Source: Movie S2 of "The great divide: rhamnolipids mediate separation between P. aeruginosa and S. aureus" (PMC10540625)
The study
The authors grow Pseudomonas aeruginosa swarms on soft agar plates (0.5% agar, 37°C) and test how they interact with other bacteria or with chemicals spotted around them.

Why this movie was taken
Wild-type P. aeruginosa was spotted at the plate centre (5 µL) and 1000 cSt polydimethylsiloxane (PDMS), a non-polar synthetic liquid lubricant, at six satellite positions (6 µL each) on a 5.8 cm circle. Left: IRIS, in which a grid of white squares on a monitor is reflected off the unstained plate surface; distortions of the reflected grid reveal surface features, including transparent liquid. Right: differential IRIS, the absolute difference between images taken 30 min apart; bright means changed, black means unchanged. One image every 30 min over 18 h after inoculation; no clock or scale bar. The Petri dish is 100 mm wide.

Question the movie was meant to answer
How do the P. aeruginosa swarm and its surfactant layer spread over time on a plate carrying PDMS spots, and what happens near the spots?

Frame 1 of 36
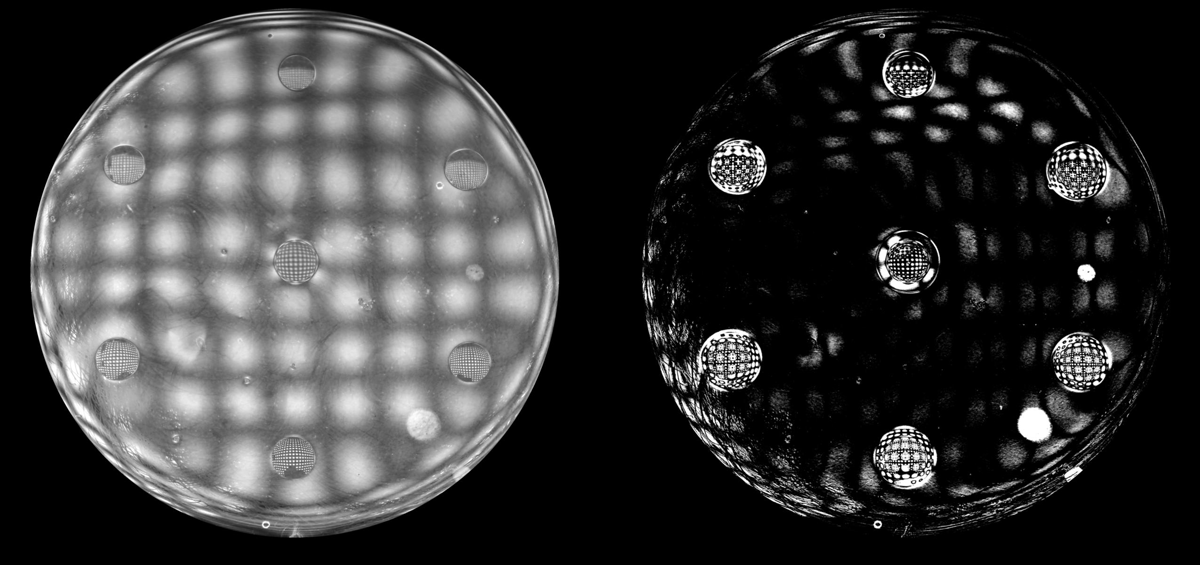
A swarm of Pseudomonas aeruginosa is a colony that makes its own liquid film. On soft agar, the cells draw water and nutrients from the gel, multiply and swim together with flagella in a thin fluid layer. From other work, once they are dense enough, quorum sensing turns on rhlAB, and the cells secrete rhamnolipids and their HAA precursors. These surfactants lower surface tension, so a transparent film can spread ahead of the cells, which often follow as branching tendrils. PDMS is non-polar and carries no nutrients or signals, so the six satellite spots test whether a purely physical change in the surface can alter the film or redirect the swarm.

At present the bacteria are confined to the central inoculum, a curved drop that reflects a miniature grid. The six PDMS spots are also still discrete domes. The differential view shows change within all seven drops, probably from settling, spreading or, at the centre, water soaking into the agar. A narrow ring around the inoculum could be drop relaxation or a little surfactant carried over with the culture; it is probably too early for much new rhamnolipid. No tendrils or broad advancing film are visible, so swarming has not visibly begun.

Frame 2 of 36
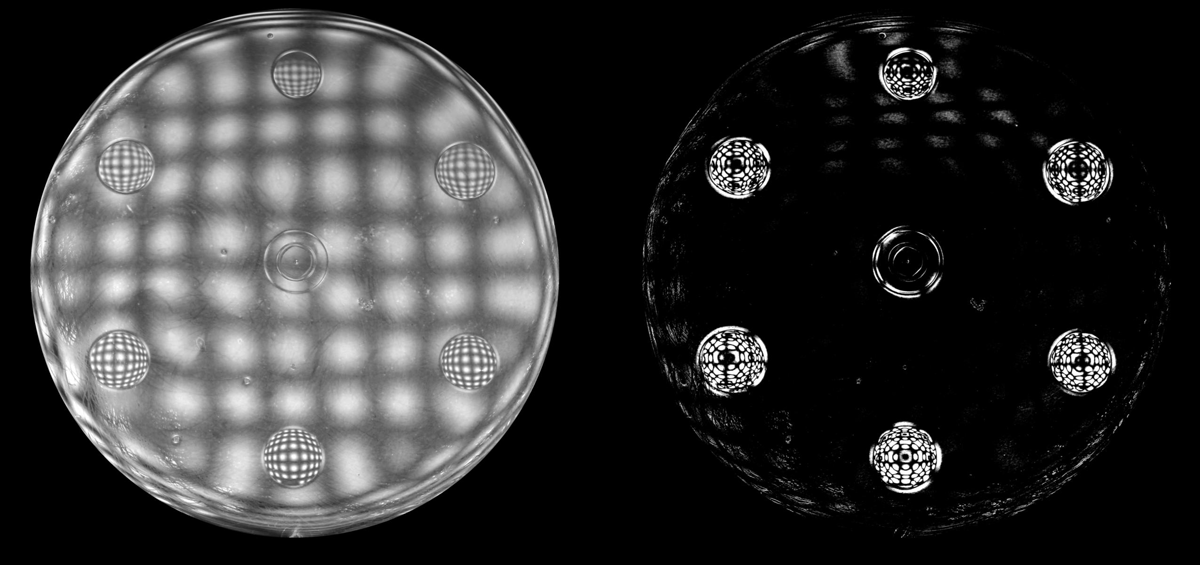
The inoculum has lost its free water to the agar, leaving the bacteria on a nearly flat wet patch: the curved drop and its miniature grid are gone, replaced by shallow concentric rims. Absorption and some evaporation best explain this within half an hour; growth is too slow. The cells are probably adapting to the surface and are not yet dense enough for strong quorum-sensing-driven rhamnolipid production.

A thin outer rim now lies beyond the original drop, so liquid has crept outward a few millimetres. This could be carried-over surfactant or simple wetting and gel swelling. The differential panel seems to compare each image with the next one, so the ring in my first note probably anticipated this rim; its slightly wider successor suggests slow further creep.

The PDMS spots have widened and flattened, as their larger reflected squares show. Viscous, water-immiscible oil is spreading without soaking in, with no bacterial contact. No tendrils are visible.

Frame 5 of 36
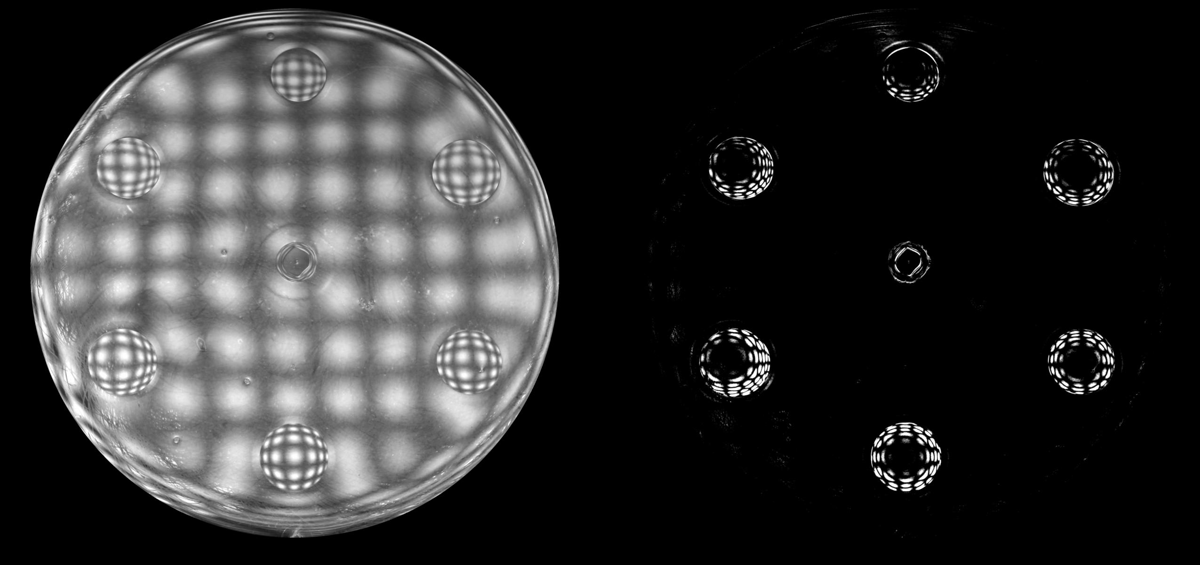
The bacteria are probably multiplying within the original inoculum site and not yet swarming. Their central patch keeps roughly the same footprint, but its edge has become sharper and slightly scalloped, and change there now concentrates on this edge and an angular inner contour. Cell growth and local water drawn from the agar could raise the patch unevenly; continued drying or gel relaxation could also contribute, since reflections cannot count cells.

The early outer rim has almost stalled and faded, creeping only about 0.1–0.2 mm per hour. The further creep I suggested was therefore brief, fitting a one-time release of inoculum liquid or carried-over surfactant better than sustained rhamnolipid secretion. Quorum-dependent production is probably still low.

The PDMS spots continue to widen and flatten, more slowly as curvature and driving force decline. A very faint ring has also begun to move out over the gel about 0.5–1 mm ahead of each visible oil edge. It could be a thin skin of oil running ahead of the drop, or gel deforming around it. No bacteria are near, so this spreading needs none.

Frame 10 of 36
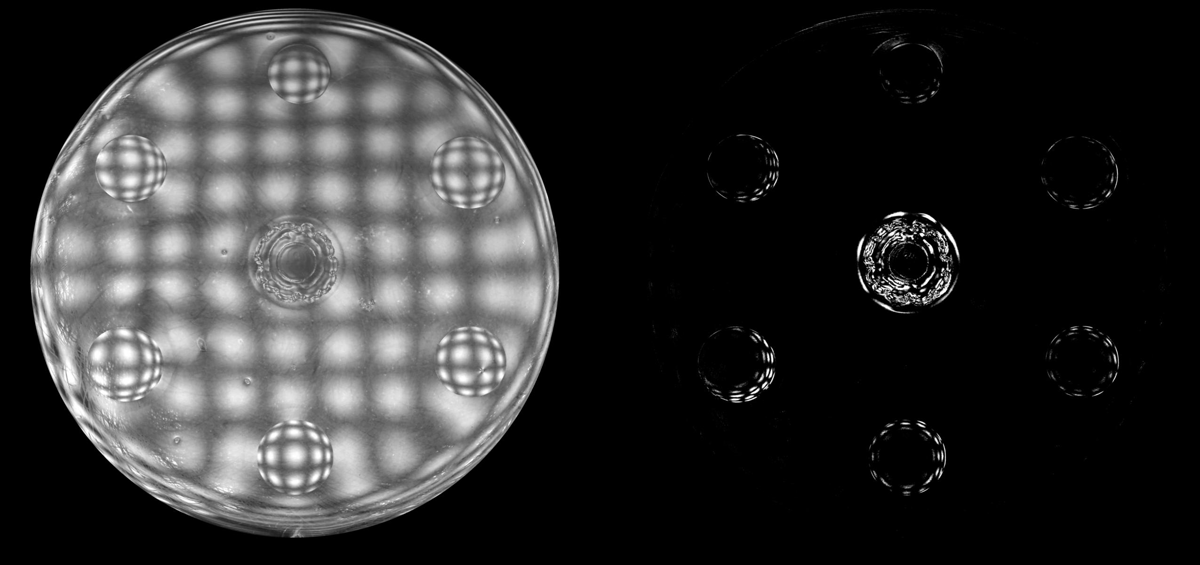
The swarm has started: the bacteria now probably make enough surfactant and draw enough water from the gel to leave the inoculum site. A rough, patchy zone first breaks out around the old patch, soon closes into a ring and widens to about 13 mm across. (Sizes take the 5.8 cm circle of spots as the scale; calling the visible disc 100 mm would make them a little over a quarter larger.) The zone probably holds swimming, multiplying cells in an uneven liquid layer, although reflections cannot count them.

A smooth outer rim runs ahead. It is the old rim moving again, at about 0.8 mm per hour, to roughly 14 mm across. Sustained movement, unlike the earlier brief creep, fits continuing secretion of rhamnolipids and HAAs; osmotic swelling could contribute. The rough zone moves faster, about 1.5 mm per hour, so the film's lead falls from about 2 to 1 mm: cells are filling gel that was already wetted. The front is nearly circular, without tendrils.

The visible PDMS spots now spread very slowly, but the faint ring around each has drawn about 1.5 mm ahead of the oil edge. The swarm is still far from both.

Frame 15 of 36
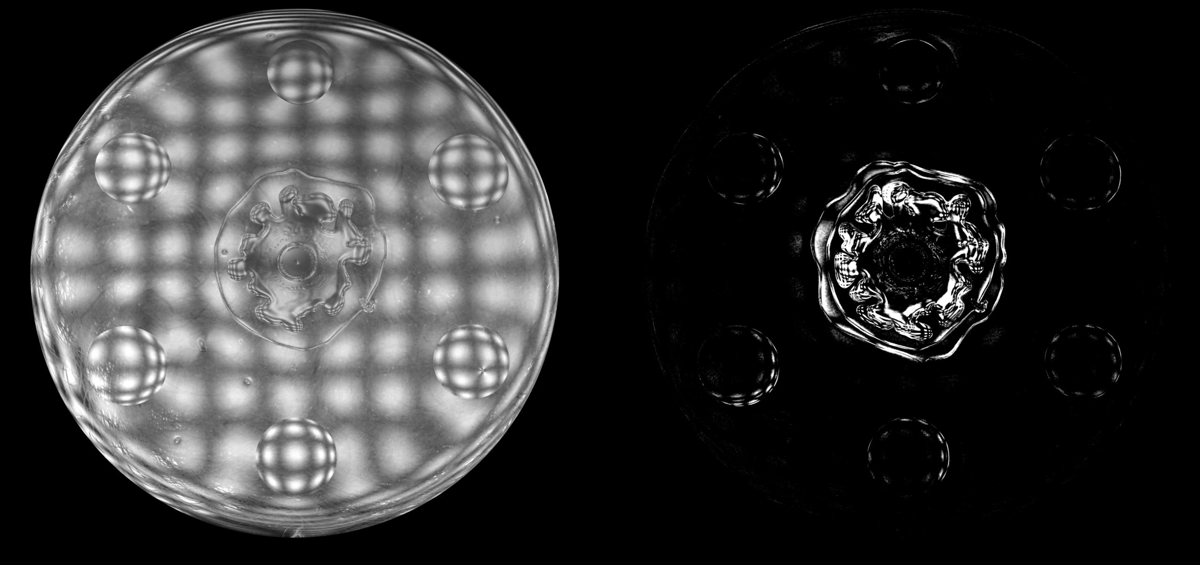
The swarm has switched from ring-like spreading to fingering: bacteria and the liquid they travel in now move outward as about ten blunt lobes, probably young tendrils. The lobes emerge on one side first, then around most of the perimeter. Their miniature grids show bulging, liquid-filled surfaces, while the region behind them smooths and falls quiet, as if fluid and cells collect at the front. Growth, water drawn from the gel and surface-tension gradients probably combine to make small bulges outrun their neighbours.

The transparent rim speeds up from roughly 1 to more than 3 mm per hour and reaches about 25 mm across, suggesting stronger rhamnolipid and HAA secretion by a denser population. Its lead over the bacterial edge has grown from about 1 to nearly 3 mm, supporting surfactant wetting ahead of the cells. The rim turns wavy, perhaps from uneven supply or gel irregularities.

The visible PDMS spots barely change, but the faint ring around each now lies about 2 mm outside the oil. The rim is just over halfway to the oil, and neither its waves nor the lobes clearly respond.

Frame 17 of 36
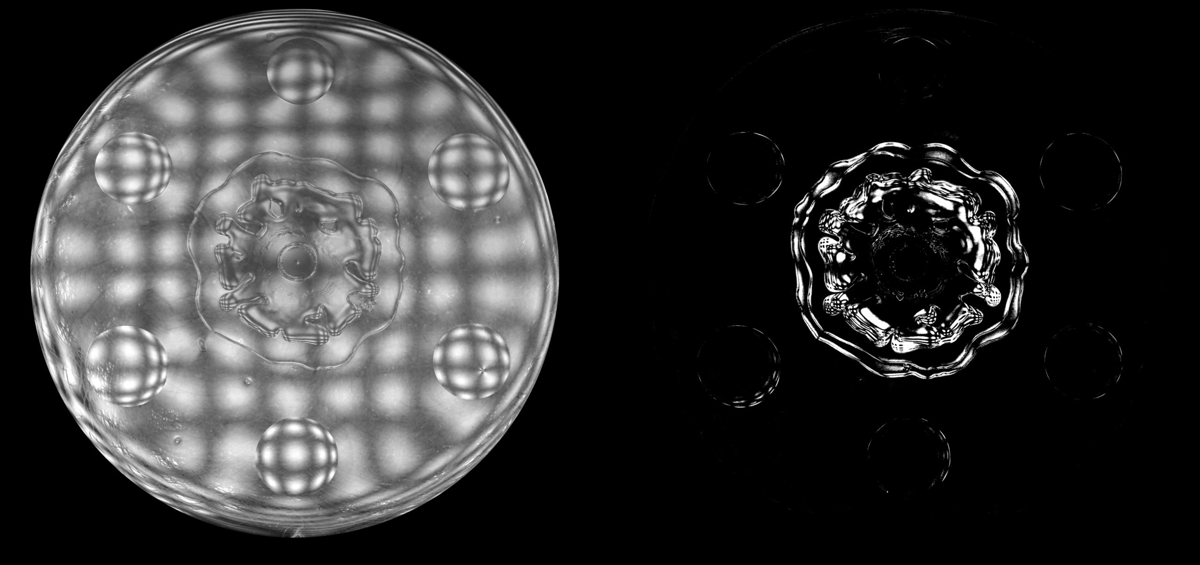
The swarm is still expanding, with its surfactant film slightly outrunning its cell-rich front. The transparent rim advances about 3.5 mm per hour to roughly 31 mm across, while the lobed front moves about 3 mm per hour. The gap between them widens from nearly 3 to about 3.5 mm, probably because rhamnolipids and HAAs spread ahead readily, whereas the thicker front also needs growth and water drawn from the gel.

The lobes are also widening sideways and joining into a nearly continuous, liquid-swollen band, with only a few clefts left between them. My reading of them as young tendrils was therefore premature: fluid and cells are probably filling the gaps faster than any finger extends. Behind the band, surface change dies away toward the quiet inoculum site.

The rim's waves have become more scalloped, but they do not clearly line up with the six PDMS spots. Roughly 6–8 mm of gel still separates film from visible oil, so contact effects cannot yet be judged.

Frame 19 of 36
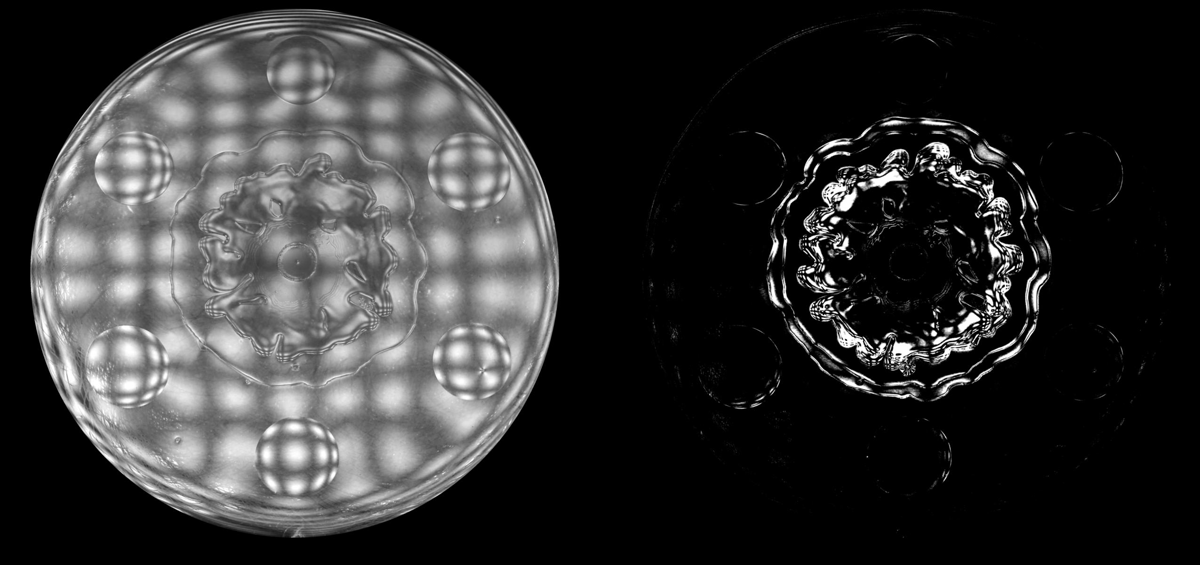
The bacterial front has nearly caught up in speed with its surfactant film. In the first half hour the film still gains a little, but in the second both advance about 3 mm per hour, carrying the front to roughly 29 mm across and the film's rim to about 37 mm, so the rim's lead settles near 4 mm. A denser, well-wetted population probably now supplies cells and fluid to its edge almost as fast as the surfactant spreads ahead.

The edge has also fingered again. The broad band breaks into perhaps 15–20 smaller, liquid-filled bulges separated by clefts, some formed as wider lobes subdivide, so the merging I described was temporary. Small leads probably grow because protruding tips meet fresh, surfactant-wetted gel. Behind them the surface quiets further, leaving only remnants of old clefts; cells there may still be active.

The film advances similarly on all sides. About 3.5–5 mm of gel still separates it from the nearest visible PDMS, and the rim shows no clear response.

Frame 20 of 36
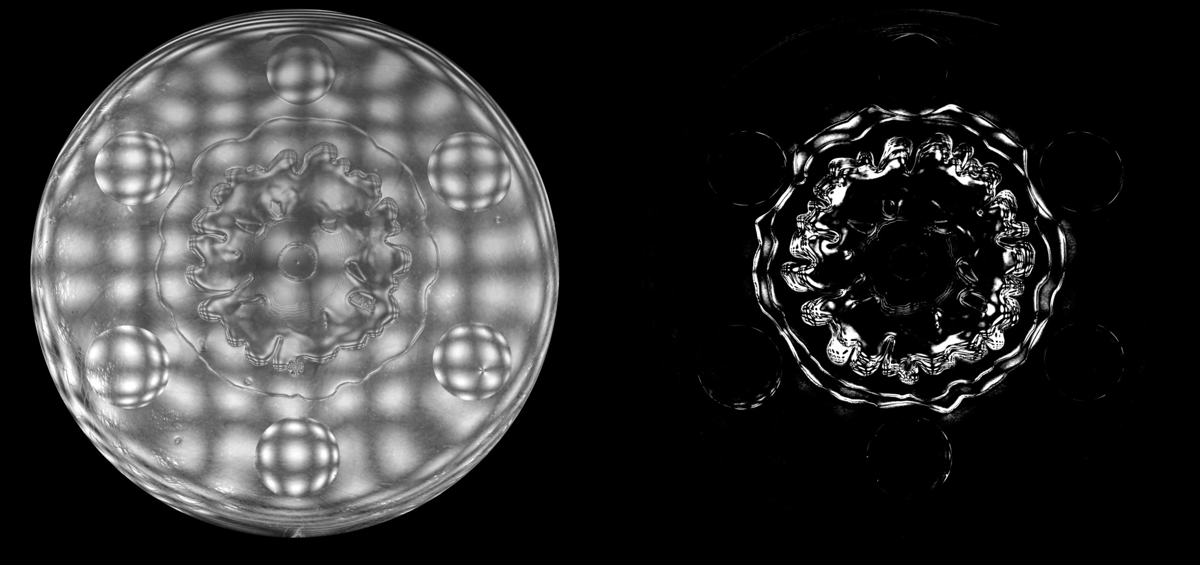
The swarm keeps feeding its surfactant film and its cell-rich edge together: both advance at about 3.5 mm per hour, and the film's lead stays a little over 4 mm. This supports my view that surfactant spreading and the supply of cells and fluid are roughly balanced; on plates without spots, tendril tips and surfactant boundary also expand in lockstep (PMC10327653). The film is now about 41 mm across.

The bacterial edge keeps fingering. Its bulges lengthen, and some split at their tips while clefts between them deepen, probably because fluid and cells favour tips on wetted gel and leave the recesses behind. Strong change is limited to these lobes and the band just behind, while the older interior is almost still.

Only about 2–3.5 mm of gel separates film from visible oil, so the film is close to the faint ring around each spot. In the differential view, which includes the film's next step, the rim looks straighter opposite some PDMS spots and gains less there than in the gaps. Local resistance is possible, but the rim was already scalloped elsewhere, so neither attraction nor repulsion is established.

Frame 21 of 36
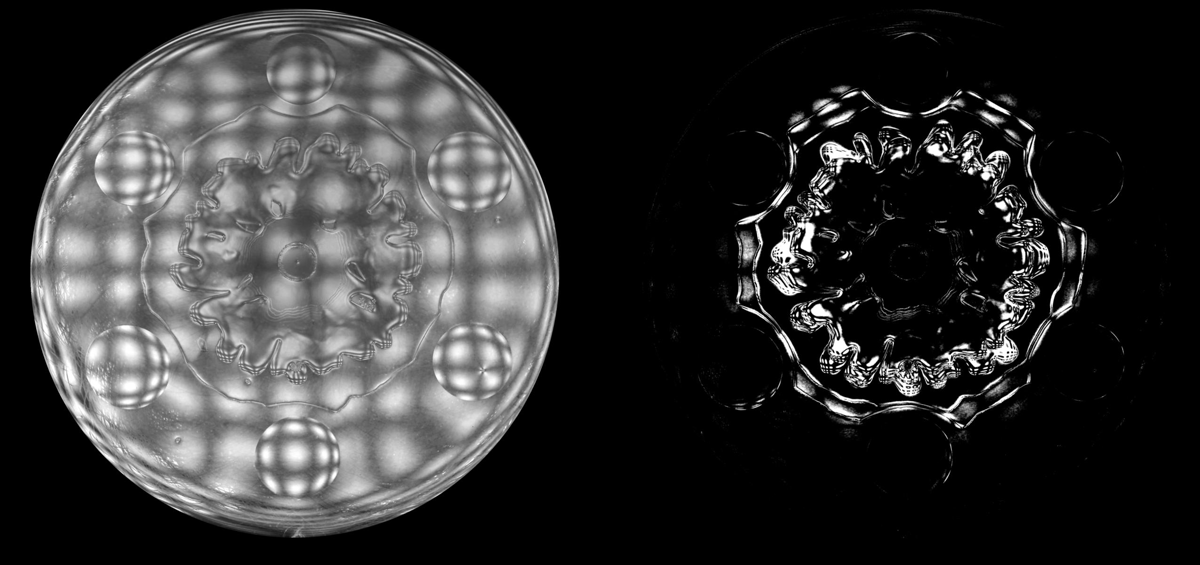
The surfactant film now responds to the PDMS: it slows sharply opposite each of the six spots and speeds up in the gaps between them. Compared with the next image, its nearly round rim becomes scalloped with six-fold symmetry, with hollows curving around the oil and sharp corners beside them. In the gaps it moves about 5 mm per hour, but only about 1 mm per hour where roughly 1–2 mm of gel remains before the visible oil edge. The straightening I noted earlier was therefore the start of real resistance.

The film slows about where the faint ring around each spot has reached, roughly 2 mm outside the oil. If that ring is a thin oil skin, PDMS, which itself has low surface tension, could weaken the surface-tension difference that pulls rhamnolipids and HAAs outward; a ridge of deformed gel could also resist the film. Neither needs a biological signal, and the spots keep their shape.

The bacterial lobes still lengthen and split all around, now about 35–38 mm across, with no clear alignment to the spots.

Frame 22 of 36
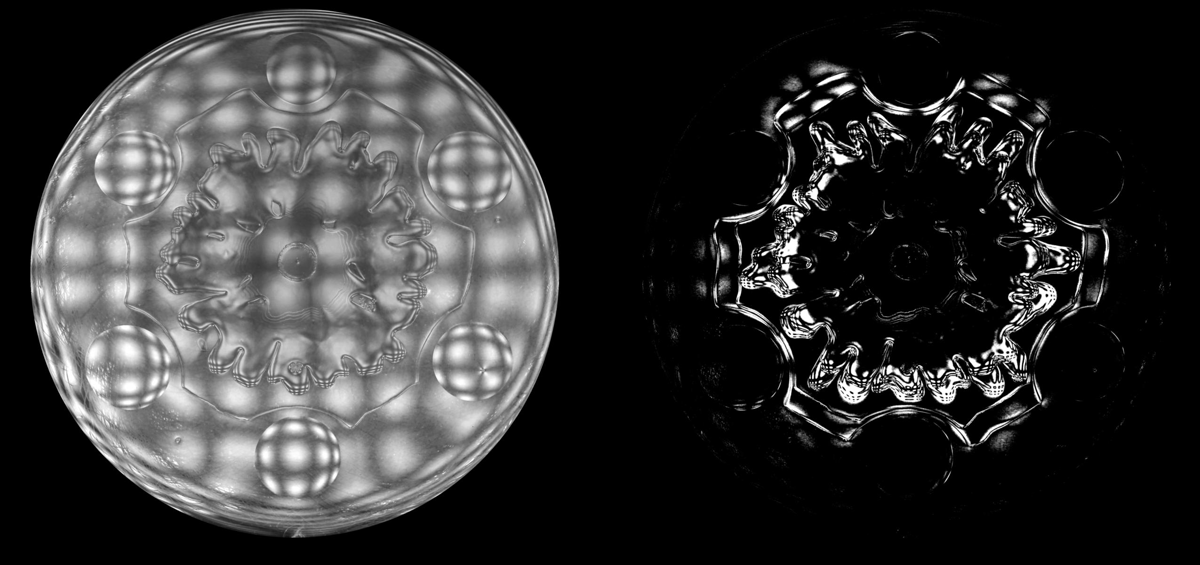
The PDMS spots still hold the surfactant film back, while swarm-fed rhamnolipids and HAAs spread through the gaps between them. The rim has gained only about 0.5 mm opposite most spots, but about 2.5 mm in the gaps in the same half hour (5 mm per hour). The differential, which includes the next step, suggests still faster spread there. Its concave arcs follow the oil outlines just outside the visible edges. This supports local resistance by PDMS, probably a spread oil skin that removes the surface-tension difference; diversion of blocked film liquid into the gaps could explain the acceleration.

The bacterial lobes advance at about 4–5 mm per hour and now span roughly 40 mm. Those facing the side gaps reach far, while some facing upper spots are shorter and others flank the top spot, a first hint of alignment. Yet lobes still advance toward the bottom spot, so bacterial redirection is not established. Where the film is held back, the nearest lobes are narrowing its lead to about 2–3 mm.

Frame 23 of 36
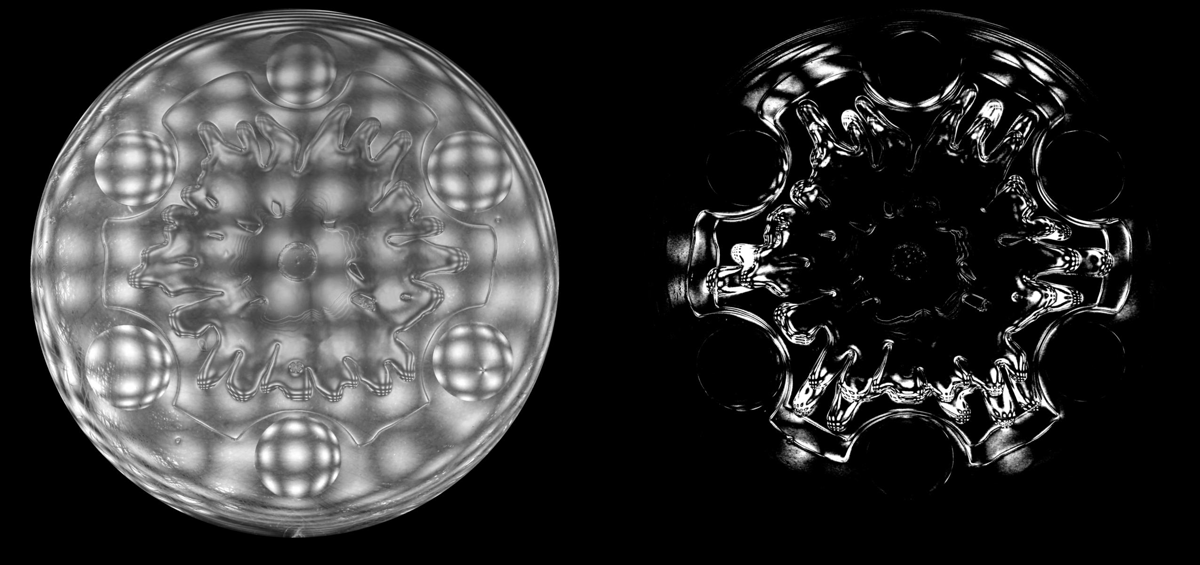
The bacteria now follow the path that PDMS has imposed on their surfactant film. Tendrils facing the two side gaps surge about 3.5 mm in half an hour, level with the film ahead of them, which gains about 3–4 mm. Those beside the bottom spot lengthen and lean into its neighbouring gaps, while those directly facing it gain only about 1 mm. The differential, which includes the next step, shows these facing tips nearly halted just inside the held-back film rim, without touching the visible oil. Short lobes also face the upper side spots, and a cleft remains opposite the top spot.

My doubt about bacterial redirection in the last note no longer holds. The tips probably follow fluid and surface-tension gradients in the wetted gel, which should weaken where rhamnolipids and HAAs cannot spread. An oil skin acting directly on the tips remains possible.

The film's scallops deepen, still curving around the oil while creeping slowly toward it, and the interior stays almost quiet, so active expansion is concentrated in the gap-directed tendrils.

